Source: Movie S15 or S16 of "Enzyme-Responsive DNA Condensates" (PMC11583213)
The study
The authors build cell-free, membrane-less droplets from four-armed DNA nanostars carrying anchor strands. They load these with fluorescent nucleic-acid substrates and add nucleic-acid-processing enzymes. No living cells are filmed.

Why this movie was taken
To view a patterned condensate in 3D after enzyme addition. Magenta (Atto 647) labels a 40 nt RNA strand, the substrate of RNase H, loaded in the outer shell. Cyan (Atto 488) labels a 25 nt uracil-containing DNA strand, the substrate of UDG, loaded in the core. A stopper strand captured unbound substrate beforehand. One enzyme was added, RNase H (25 U/mL) or UDG (150 U/mL in the matching experiments). Frames are 3D reconstructions from Oblique Plane Microscopy, a light-sheet method, and appear cut open. Panels: left magenta, middle cyan, right both overlaid. The printed clock runs from 0 to 119 min over 120 frames, about 1 min apart. Scale bar 10 µm; 30 °C.

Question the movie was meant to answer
How does each labelled substrate change in amount and position over time after the enzyme is added?

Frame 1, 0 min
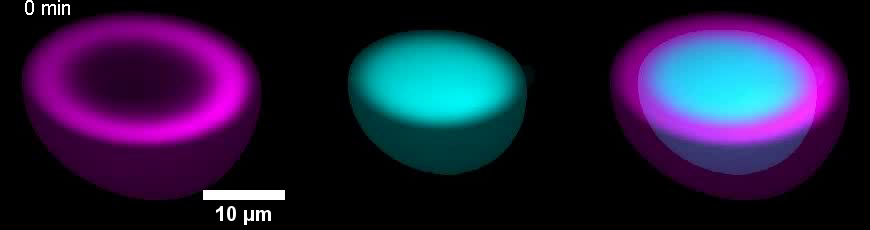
This is a membrane-less, cell-free droplet: a network of four-armed DNA nanostars whose anchor strands hold labelled substrates by base pairing. The 40 nt RNA (Atto 647) occupies the shell and the 25 nt uracil-DNA (Atto 488) the core. In related condensates, such patterns arise when a short strand penetrates quickly and a longer, slower one displaces it from the outside inward; a stopper that captures free strands then halts the process. That probably happened here.

The experiment asks whether an enzyme can enter this network and act only on its own substrate. RNase H cuts RNA paired to DNA, whereas UDG removes uracil, leaving abasic sites that weaken the duplex. Either can free dye-bearing strands or fragments to diffuse away, so fading would report release, not the chemical cut itself.

At 0 min both substrates are still retained. The RNA forms a continuous shell around a nearly RNA-poor centre, and the uracil-DNA fills a core about 22 µm wide inside a droplet of about 29 µm. Their graded, overlapping boundary fits a reaction–diffusion front rather than two sealed compartments. The near side is brighter in both channels, probably from rendering, so it is not evidence of local digestion. This frame cannot identify the enzyme.

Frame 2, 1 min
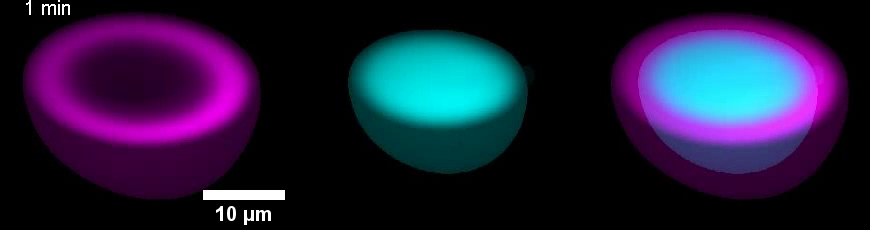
The droplet already loses a little RNA in this first minute: the shell fades by about 5–6% around its whole ring, near and far sides alike, while the uracil-DNA core does not fade. The ring stays closed, and its visible outer limit draws in by only about 0.1 µm, as simple dimming would cause. With only two time points, this drop could be the start of RNA release or bleaching, so it does not yet identify the enzyme as RNase H.

Most substrate strands must still be paired to anchors on this timescale. Early enzyme action may be larger than the fade shows: the enzyme must enter the network, and a cut or base-excised strand stays visible until its dye-bearing part unbinds and diffuses out. Continued loss of one substrate while the other holds steady would be the telling sign.

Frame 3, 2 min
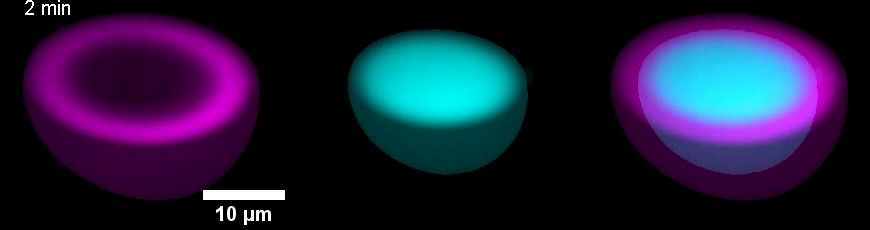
The RNA shell keeps fading, by about 7–8% in this minute, while the uracil-DNA core holds steady or looks marginally brighter. The second drop is slightly larger than the first and is shared by the near and far sides of the ring, so random frame-to-frame variation is an unlikely explanation. Loss from the RNA alone is what RNase H would produce: it cuts the RNA strand where it is paired to DNA, and the shortened, dye-bearing pieces unbind and diffuse out. Bleaching of Atto 647 could still give the same fade, so the enzyme is not settled.

The shell remains closed, with nearly the same outer edge and width, and the RNA-poor centre dims a little rather than filling in. If digestion has begun, it is thinning out the bound RNA within the shell rather than visibly stripping it from the surface inward, and released pieces are not collecting in the core. The steady core gives no sign of UDG-driven release so far.

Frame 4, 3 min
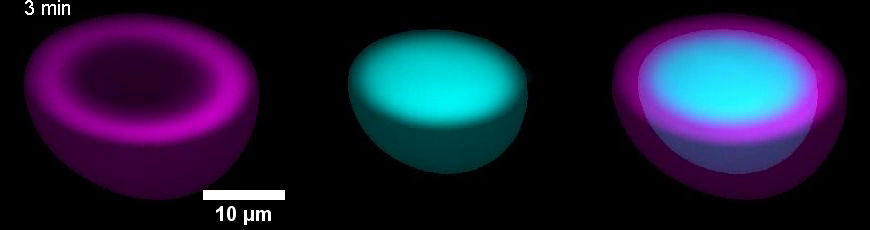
The RNA shell loses roughly a tenth of its brightness along its brightest stretch in this minute, the third and largest drop in a row, and the dimmer far side fades by the same fraction. The uracil-DNA core keeps its brightness and extent, so the droplet's network and its anchors are probably intact, and the loss is specific to the RNA.

This strengthens the case for RNase H. The loss has quickened from about 5% to 9% per minute rather than starting after a silent delay. That is what I would expect if enzyme is still entering the network and each strand must be cut enough for its dye-bearing piece to unpair. Bleaching remains possible, but it would have to be fast for light-sheet imaging, and it should not speed up.

The RNA fades around the whole ring while its peak stays in the middle of the shell, and the outer edge has moved in by only about 0.25 µm since the start. RNase H, if responsible, is probably already working through much of the shell's depth, rather than advancing as a sharp front. The RNA-poor centre stays dark, so released fragments are not visibly rebinding there.

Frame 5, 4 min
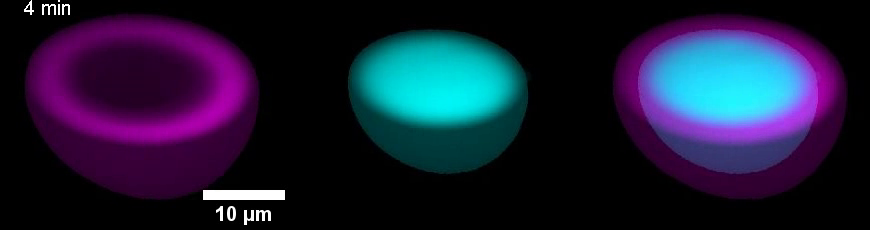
The droplet keeps losing RNA from its shell at about the pace of the previous minute, again by close to a tenth along the brightest stretch, while the uracil-DNA core shows no clear change. A fourth consecutive, one-sided drop fits RNase H now cutting the RNA steadily, with the dye-bearing pieces leaving the network. Atto 647 bleaching could still contribute, since the core carries a different dye and cannot rule that out.

The shell dims on both its near and far sides without a clear shift of either boundary, so loss still seems to occur through its depth. If the RNA–DNA duplexes are being cut, some shell anchors may be losing their partners, yet the uracil-DNA has not visibly spread outward. Its strands probably stay paired to core anchors on this timescale, so the pattern is being weakened by removal of one substrate rather than blurred by mixing of the two.

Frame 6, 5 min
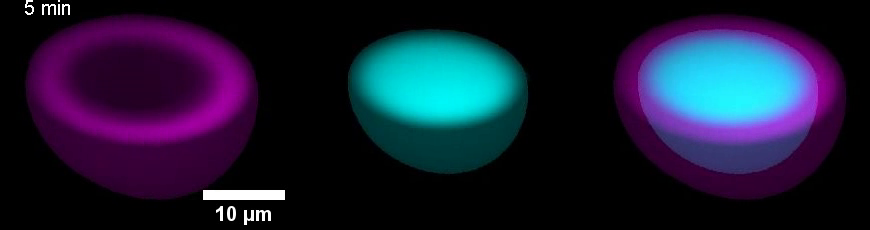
The shell keeps losing RNA, with its brightest stretch down by somewhat under a tenth in this minute, while the uracil-DNA core holds its brightness and extent. A fifth one-sided drop makes steady RNase H cutting the best reading, with dye-bearing pieces unpairing and leaving the droplet, although Atto 647 bleaching is still not excluded.

The shell stays closed and fades along both its near and far sides, with its peak in about the same place. Its outer edge may sit very slightly further in, but by only about 0.1 µm, which dimming alone could produce, so this is not yet surface-first erosion. The even loss suggests that enzyme entry is not strongly limiting and that cutting or fragment release sets the pace. The RNA-poor centre does not brighten, so freed fragments are probably too short to rebind there, or they escape quickly.

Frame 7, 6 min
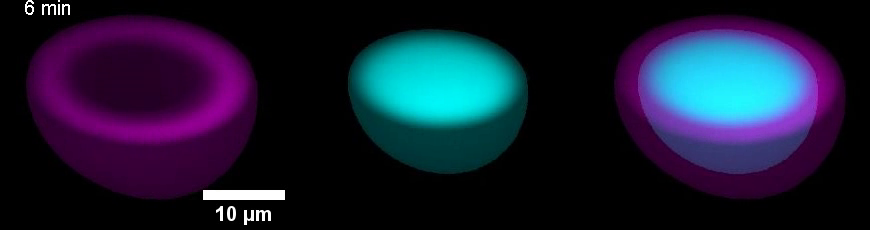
The shell loses RNA at much the same pace, again by somewhat under a tenth along its brightest stretch, while the uracil-DNA core keeps its size and brightness. A similar fraction lost each minute since 3 min means that the process has not yet run down, so RNase H, if it is the enzyme present, is probably still active on the RNA–DNA duplexes that remain. Atto 647 bleaching could add to the fade.

The RNA's outer boundary may have crept inward by just under 0.1 µm again, as in earlier minutes. Strands near the surface could be going slightly faster, since the enzyme arrives there first and fragments have the shortest way out. Overall dimming would also pull in the visible edge, and the shell's peak has not clearly shifted, so loss through its depth remains the better reading. The unchanged core argues against shrinkage of the whole DNA network.

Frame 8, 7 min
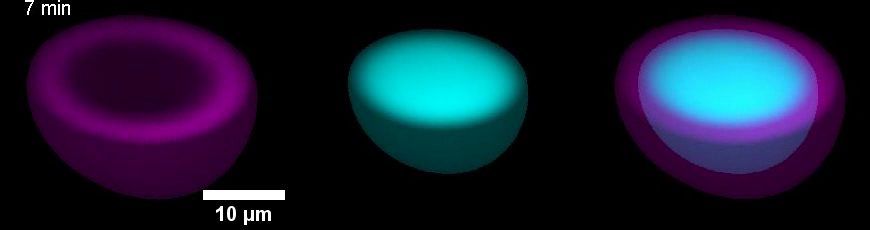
The shell keeps losing RNA, by somewhat under a tenth along its brightest stretch, while the uracil-DNA core shows no clear change. Both the near and far sides of the shell fade, and its inner boundary stays put, so the remaining RNA strands are not visibly moving toward the core.

A roughly constant fraction lost each minute means that the absolute loss shrinks as RNA runs down. This pattern fits RNase H working below saturation, or fragments unpairing at a fixed rate, though the interval is too short to settle the kinetics. Bleaching would also remove a fixed fraction per exposure, so the rate alone cannot exclude it.

The outer edge again sits inward by no more than about 0.1 µm, which dimming could explain. Surface-first loss remains unproven, and the steady core suggests that the DNA network itself is intact.

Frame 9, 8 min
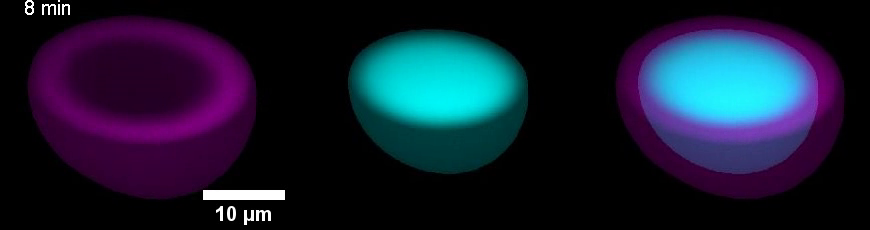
The shell loses RNA for another minute, by somewhat under a tenth along its brightest stretch, while the uracil-DNA core keeps its brightness and outline. RNA-selective release by RNase H remains the best reading, with Atto 647 bleaching still possible.

The RNA's visible outer edge sits inward by less than 0.1 µm this minute. Similar steps have run the same way since the start and now add up to about 0.6 µm on each side. That could mean that strands nearest the surface are depleted first, where RNase H arrives earliest and fragments have the shortest way out. A fading, graded edge would also seem to retreat, however, and the shell's peak and inner boundary have not clearly moved. Loss through the whole depth of the shell, with at most a slight surface bias, therefore remains the better reading. The unchanged core argues against the whole network shrinking, although it does not show where the unlabelled DNA surface lies.

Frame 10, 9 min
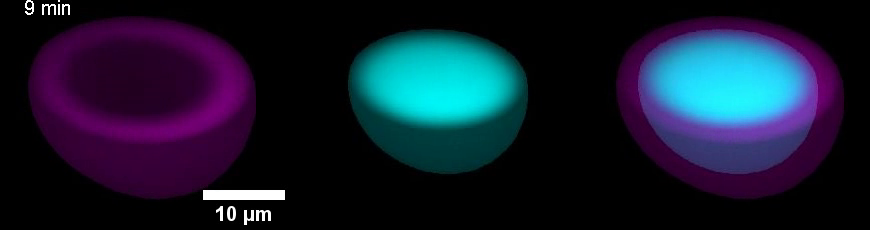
The shell loses a little more RNA, again by somewhat under a tenth along its brightest stretch, while the uracil-DNA core keeps its brightness and outline. RNase H cutting, followed by escape of dye-bearing pieces, remains the best reading, with Atto 647 bleaching still possible.

Adding up the drops since the start, the brightest part of the shell has lost about half its displayed RNA signal, and probably more of the RNA itself if the display has a background. At fixed depths from near the surface to the inner shell, broadly similar fractions are gone. Such even loss would by itself pull in the visible edge, which has retreated about 0.65 µm in total, so surface-first digestion is not needed to explain it. The weak RNA signal in the centre has also dimmed rather than grown.

Even if many shell anchors have now lost their RNA partners, uracil-DNA has not visibly moved outward to take them. Its strands probably unpair too rarely to exchange. In related condensates even a 14 nt pairing does not come apart on its own during an experiment (PMC9523701).

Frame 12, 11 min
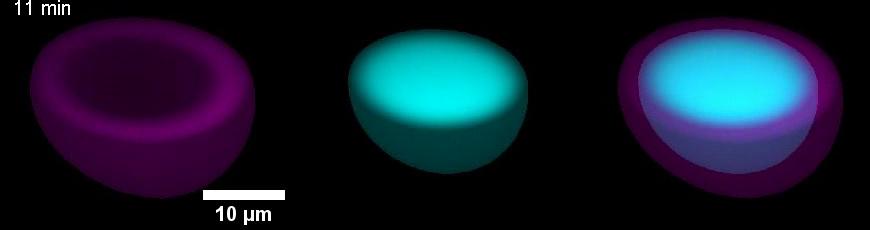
The shell keeps losing RNA through these two minutes, but perhaps at a gentler pace: its brightest stretch falls by somewhat over a tenth in total, compared with nearly that much in single minutes earlier. The uracil-DNA core holds its brightness and outline, so the loss remains RNA-selective, as expected for RNase H. If the slowing is real, the remaining strands may be harder to cut or release. A constant background would also make a steady loss look slower, and bleaching alone should keep removing a similar fraction, so the change in pace is too small to lean on.

The RNA's visible outer edge draws in by about 0.15 µm on both sides while the core edge stays fixed, so the RNA-bearing rim outside the core becomes slightly narrower. The retreat since the start is now about 0.8 µm. It could include some surface depletion, though a dimming edge would also appear to retreat. The peak and inner boundary hold their places, so any surface bias still sits on top of loss through the shell's depth.

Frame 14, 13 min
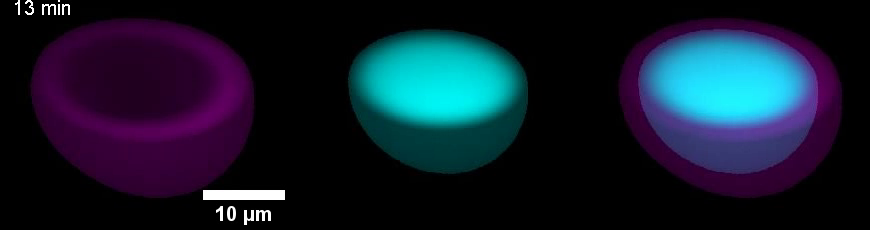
The shell keeps losing RNA, but more slowly than in the first minutes: its brightest stretch falls by only about a tenth over these two minutes, split between both. The uracil-DNA core keeps its brightness and outline. This is a second interval at the gentler pace, so the slowing first suspected at 11 min is more likely real. RNase H cutting with fragment release could slow this way if the most accessible RNA–DNA duplexes went first, leaving strands that are harder to reach or pieces that unpair slowly. Some loss of enzyme activity is also possible. Simple bleaching at a fixed rate fits a slowing fractional loss less well, but the low remaining signal makes this a weak test.

The RNA's visible outer edge sits inward by another 0.1–0.2 µm at most, which dimming could explain. The shell remains closed around an RNA-poor centre, with no visible inward redistribution of RNA or outward spread of uracil-DNA.

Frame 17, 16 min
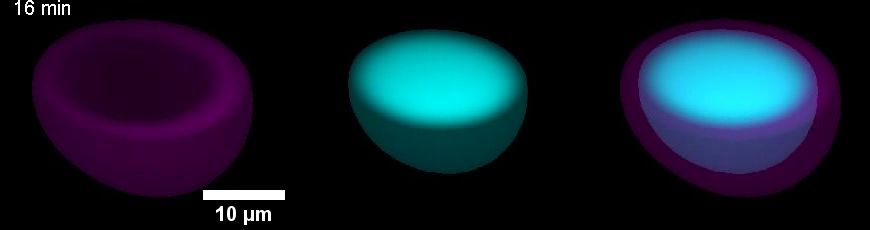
The shell is still losing RNA, but slowly: its brightest stretch falls by only around a tenth over these three minutes, in small steps, while the uracil-DNA core keeps its brightness and outline. The slowing noted at 11 and 13 min therefore continues. If RNase H is responsible, the easily cut or quickly released strands have probably gone, leaving RNA that is harder to reach, pieces that unpair slowly, or a less active enzyme. A residual background in the RNA channel would also make the fractional loss look slower, so the kinetics do not separate these.

The RNA's outer limit draws in by another 0.1–0.2 µm, while the shell's peak and inner boundary hold. The rendered surface probably marks a brightness cutoff, which would retreat as the RNA thins even without surface-first digestion. The steady core shows that loss of most of the shell's RNA signal still has not loosened uracil-DNA from its anchors.

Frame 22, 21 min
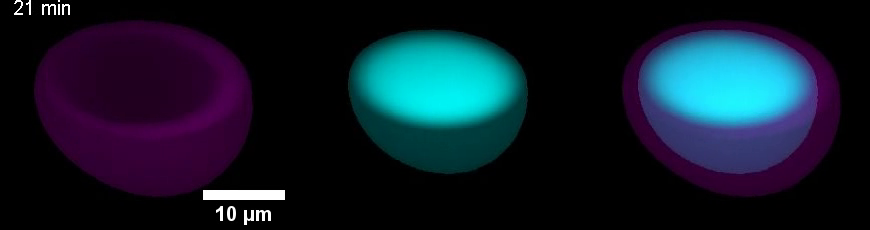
The shell's RNA loss has nearly levelled off: its brightest stretch falls by at most about a tenth over five minutes, an amount lost in roughly one minute early on. The uracil-DNA core keeps its brightness and outline. If RNase H is acting, it has probably used up most of the RNA it can readily cut and release, leaving protected strands, slowly unpairing pieces or a weakened enzyme. Continued fixed-rate bleaching would not by itself slow this much, so it is now a poorer explanation for the early fast fade, although background signal could exaggerate the plateau.

The RNA-poor centre stays about equally dim while the shell fades toward it, so the contrast between them shrinks through loss from the shell, not inward movement of RNA. The shell's visible outer limit retreats by only about 0.1–0.2 µm, still explicable by a brightness cutoff. A faint closed ring remains, showing that some dye-bearing RNA is still held in its original zone.

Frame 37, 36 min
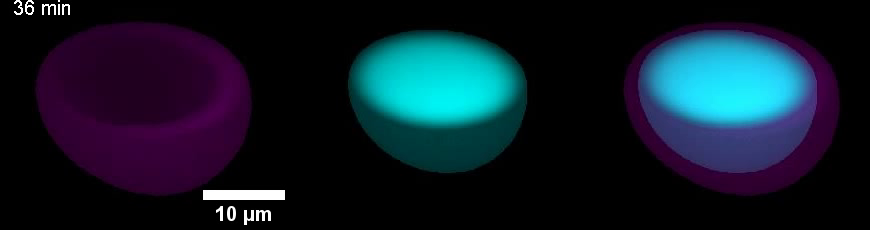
The shell has entered a slow phase: over these 15 minutes the RNA signal along its brightest stretch slips only slightly, in steps hardly larger than frame-to-frame variation, while the uracil-DNA core keeps its brightness and outline. If illumination was unchanged, this slow drift limits how much Atto 647 bleaching could have contributed to the fast early fade, so RNase H release remains the better explanation.

A faint ring still stands out from the RNA-poor centre, so the leftover signal is not just uniform background. It probably includes uncut RNA, or cut pieces whose dye-bearing end stays paired to its anchor. The frames cannot tell these apart, nor show whether the enzyme is still active.

The RNA's visible limit draws in by about 0.2 µm at most, again explicable by dimming. Uracil-DNA still has not spread into the depleted shell, so its pairing in the core remains stable long after most of the RNA signal has gone.

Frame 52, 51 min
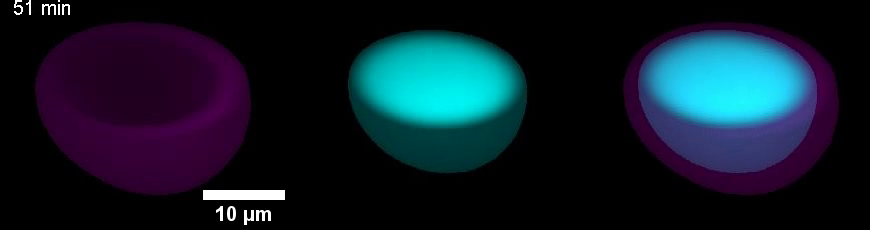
The droplet has reached a near-plateau: over these 15 minutes neither the remaining RNA in the shell nor the uracil-DNA in the core changes by more than the variation between neighbouring frames. The faint RNA ring persists around its RNA-poor centre, so a fraction of dye-bearing strands is still held where it was first loaded. If RNase H is the enzyme, this fraction is probably poorly cut or ends in pieces paired stably to their anchors, though an inactive enzyme would look the same.

With imaging apparently continuing as before, such a stable leftover signal makes strong Atto 647 bleaching an unlikely cause of the early fade. The RNA's visible outer limit has also stopped drawing in now that the fading has stopped. That fits a brightness cutoff, but surface-first loss that has ended would do the same. The core's steady outline again shows no uracil-DNA moving into the depleted shell.

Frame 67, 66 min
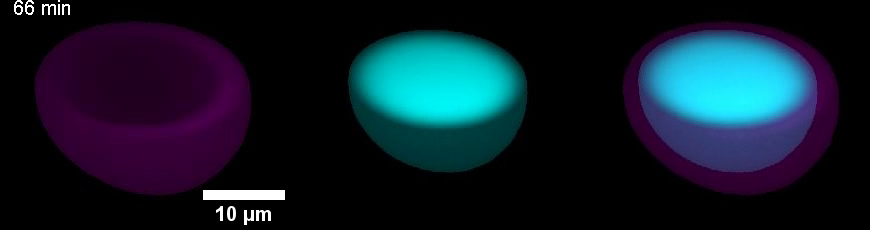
The droplet stays on its plateau for another 15 minutes: the RNA left in the shell ends at the level it had at 51 min, and the uracil-DNA core brightens by only 1–2%, too little to mean new binding rather than a small imaging drift. The faint RNA ring keeps its inner and outer limits, with no drift into the RNA-poor centre. Over the half hour since 36 min there has been no net loss, so slow release of weakly paired pieces is not visible here.

If RNase H is present, the leftover fraction is probably out of its reach, or already cut into pieces that stay firmly paired. Pieces that unpair and rebind at equal rates would look the same.

Uracil-DNA still has not spread into the depleted shell. Its strands may simply not come off, or undyed RNA remnants may still occupy the shell anchors. The core's hour-long stability shows that uracil-DNA is retained, with no sign of UDG-driven release.

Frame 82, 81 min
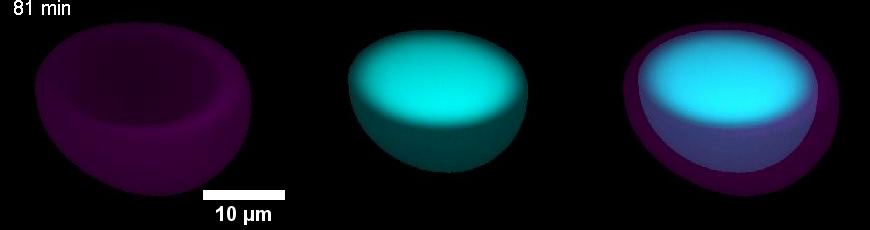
The shell begins to lose RNA again, slowly. Over these 15 minutes its brightest stretch falls by about 4–5%, several times the variation between neighbouring frames, and the faint part of the ring dims too. Measured above the level of the RNA-poor centre, this is roughly a tenth of the ring that remained. The uracil-DNA core changes by less than 1% and keeps its outline.

The loss is selective again, but it is far slower than the first phase. Slow cutting of RNA that is hard to reach, or gradual escape of pieces that were weakly paired, could cause it. Slow Atto 647 bleaching or a drift in illumination or focus would look similar, and total brightness cannot separate these.

The ring keeps its outer limit, and the centre does not fill, so RNA is leaving rather than redistributing. The core still gives no sign of UDG-driven release, so the early loss of RNA alone remains the main evidence for RNase H.

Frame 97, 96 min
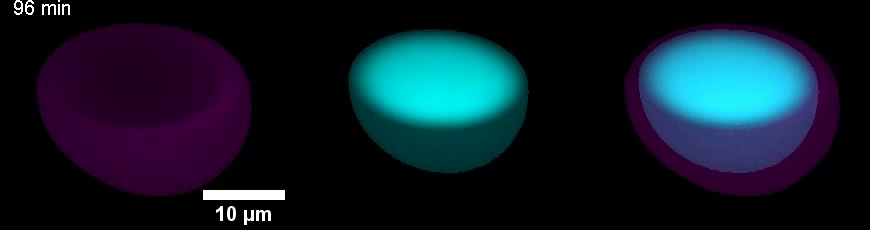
The shell keeps losing RNA slowly. Its brightest stretch falls by 7–8% over these 15 minutes, clearly beyond frame-to-frame variation, and the ring has lost roughly a sixth of what still stood above the RNA-poor centre. The centre does not fill, and the RNA's visible outer limit draws in by a little under 0.1 µm, as dimming would cause.

The uracil-DNA core is dimmer by only 1–2%, across its whole cut face, while its outline holds and no uracil-DNA appears in the depleted shell. So slight a fade probably reflects slow Atto 488 bleaching, a small imaging drift or a trace of strand loss. A drift shared by both dyes could explain part of the RNA's fall, but the RNA falls several times more, so some loss or bleaching specific to it is likely.

UDG action that released strands efficiently should have emptied the core far more. The core's retention therefore still supports RNase H as the added enzyme, with most of its visible effect finished in the first 20 minutes or so.

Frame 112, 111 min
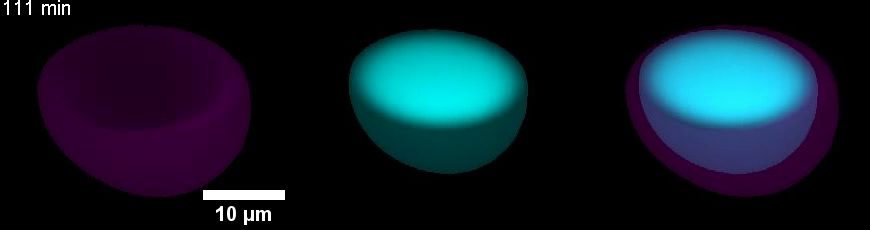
The shell goes on losing RNA slowly, by about 6% along its brightest stretch in these 15 minutes, or somewhat over a tenth of the ring still standing above the RNA-poor centre. The centre does not fill, and the RNA's visible outer limit sits less than 0.1 µm further in, which dimming explains. Much of the ring is now hard to tell from the centre, so little dye-bearing RNA is left in the shell.

The core's slight fade continues, again by only 1–2%, over the whole cut face while its outline holds. Slow Atto 488 bleaching, a small imaging drift or minor strand loss remains possible.

The RNA loss is much slower than at the start, as expected if the easily cut strands went early and a resistant or firmly paired remainder leaks away or bleaches. With no outward spread or large release of uracil-DNA, selective RNA release by RNase H is still the best reading.

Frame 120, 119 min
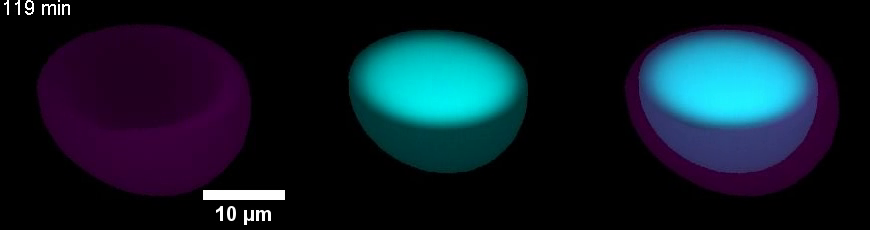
The droplet ends the recording steady. Over these last eight minutes, neither the RNA left in the shell nor the uracil-DNA in the core changes clearly beyond frame-to-frame variation, so the slow RNA loss of the previous half hour has paused. A very faint RNA ring, clearest on one side, still surrounds an RNA-poor centre, and its outer limit does not retreat further.

Over two hours, the shell lost most of its RNA signal, mainly in the first 20 minutes and through its depth, while uracil-DNA stayed in the core. This is best explained by RNase H cutting anchor-paired RNA and dye-bearing pieces escaping through an intact network. A small leftover fraction remained, perhaps as uncut RNA or firmly paired pieces.

In the study's counterpart movie the opposite happens: the uracil-DNA core fades away while the RNA shell persists, as expected for UDG. UDG action can therefore empty such a core, and its retention here argues against added UDG. The persistent Atto 647 shell there also makes bleaching an unlikely cause of the fast fade, if the imaging settings matched.

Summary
This cell-free droplet is a DNA-nanostar network whose anchors hold two substrates by base pairing: RNA in the shell and uracil-DNA in the core. RNase H cuts RNA paired to DNA, so dye-bearing pieces can unpair and diffuse out.

At 0 min both substrates were retained. RNA loss began in the first minute, at about 5%, and quickened to about 9% per minute by 3 min. The displayed RNA signal had halved by 9 min, and about 60% was gone if the final level of the centre is taken as background. Loss slowed over 11–20 min, and the ring was steady from about 36 to 66 min. It then fell slowly again until about 111 min, losing roughly a third of what still stood above the centre. The weak RNA signal in the centre also dimmed in the first 13 min and never filled. The shell's visible outer limit moved inward by about 1.4–1.5 µm per side, mostly before 36 min. Uracil-DNA kept its outline and its brightness to within a few percent, so the network probably stayed intact.

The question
The movie answers the descriptive question clearly. Between 0, 5 and 11 min the shell loses RNA around the whole ring, without RNA filling the centre. A faint ring remains at 51 min and is fainter at 119 min. Uracil-DNA stays in the core throughout, rising by 1–2% to about 75 min and then falling by 3–4%. The frames alone do not identify the enzyme, but the counterpart 3D movie shows the opposite: its core loses half its signal by about 48 min and disappears by about 165 min, as expected for UDG, while the RNA shell stays within about 12%. RNase H is therefore the likely enzyme here. Atto 647 bleaching is an unlikely cause of the fast fade, if imaging settings matched, but it could contribute to the late one. A no-enzyme control would settle that.

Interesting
1. RNA loss has a fast phase, a pause and a slow late loss. Protected RNA, firmly paired pieces, rebinding or enzyme decline could explain the remainder, and bleaching or imaging drift could add to the late fall. The slowing is sure, its cause is not. Add fresh RNase H late, exchange the surrounding buffer, and check RNA lengths on a gel.

2. RNA fades through the shell's depth while its visible edge retreats. By 9 min broadly similar fractions are gone at all depths, so even loss behind a rendering cutoff could explain the retreat. Confidence in loss through the depth is fairly high. In the companion flat-field RNase H movie, however, the RNA dims more toward the surface while the bright-field outline keeps its size, about 20 µm, so a surface bias is possible without shrinkage of the network. Measure raw radial profiles here with labelled RNase H and a permanent network dye.

3. Uracil-DNA does not visibly spread into the depleted shell. Its pairing is probably long-lived: in related condensates even 14 nt pairings do not detach on experimental timescales (PMC9523701). RNA remnants may also block shell anchors. Retention is quite sure, the reason less so. Photobleach part of the core to measure exchange, and add a labelled probe strand to reveal free shell anchors.

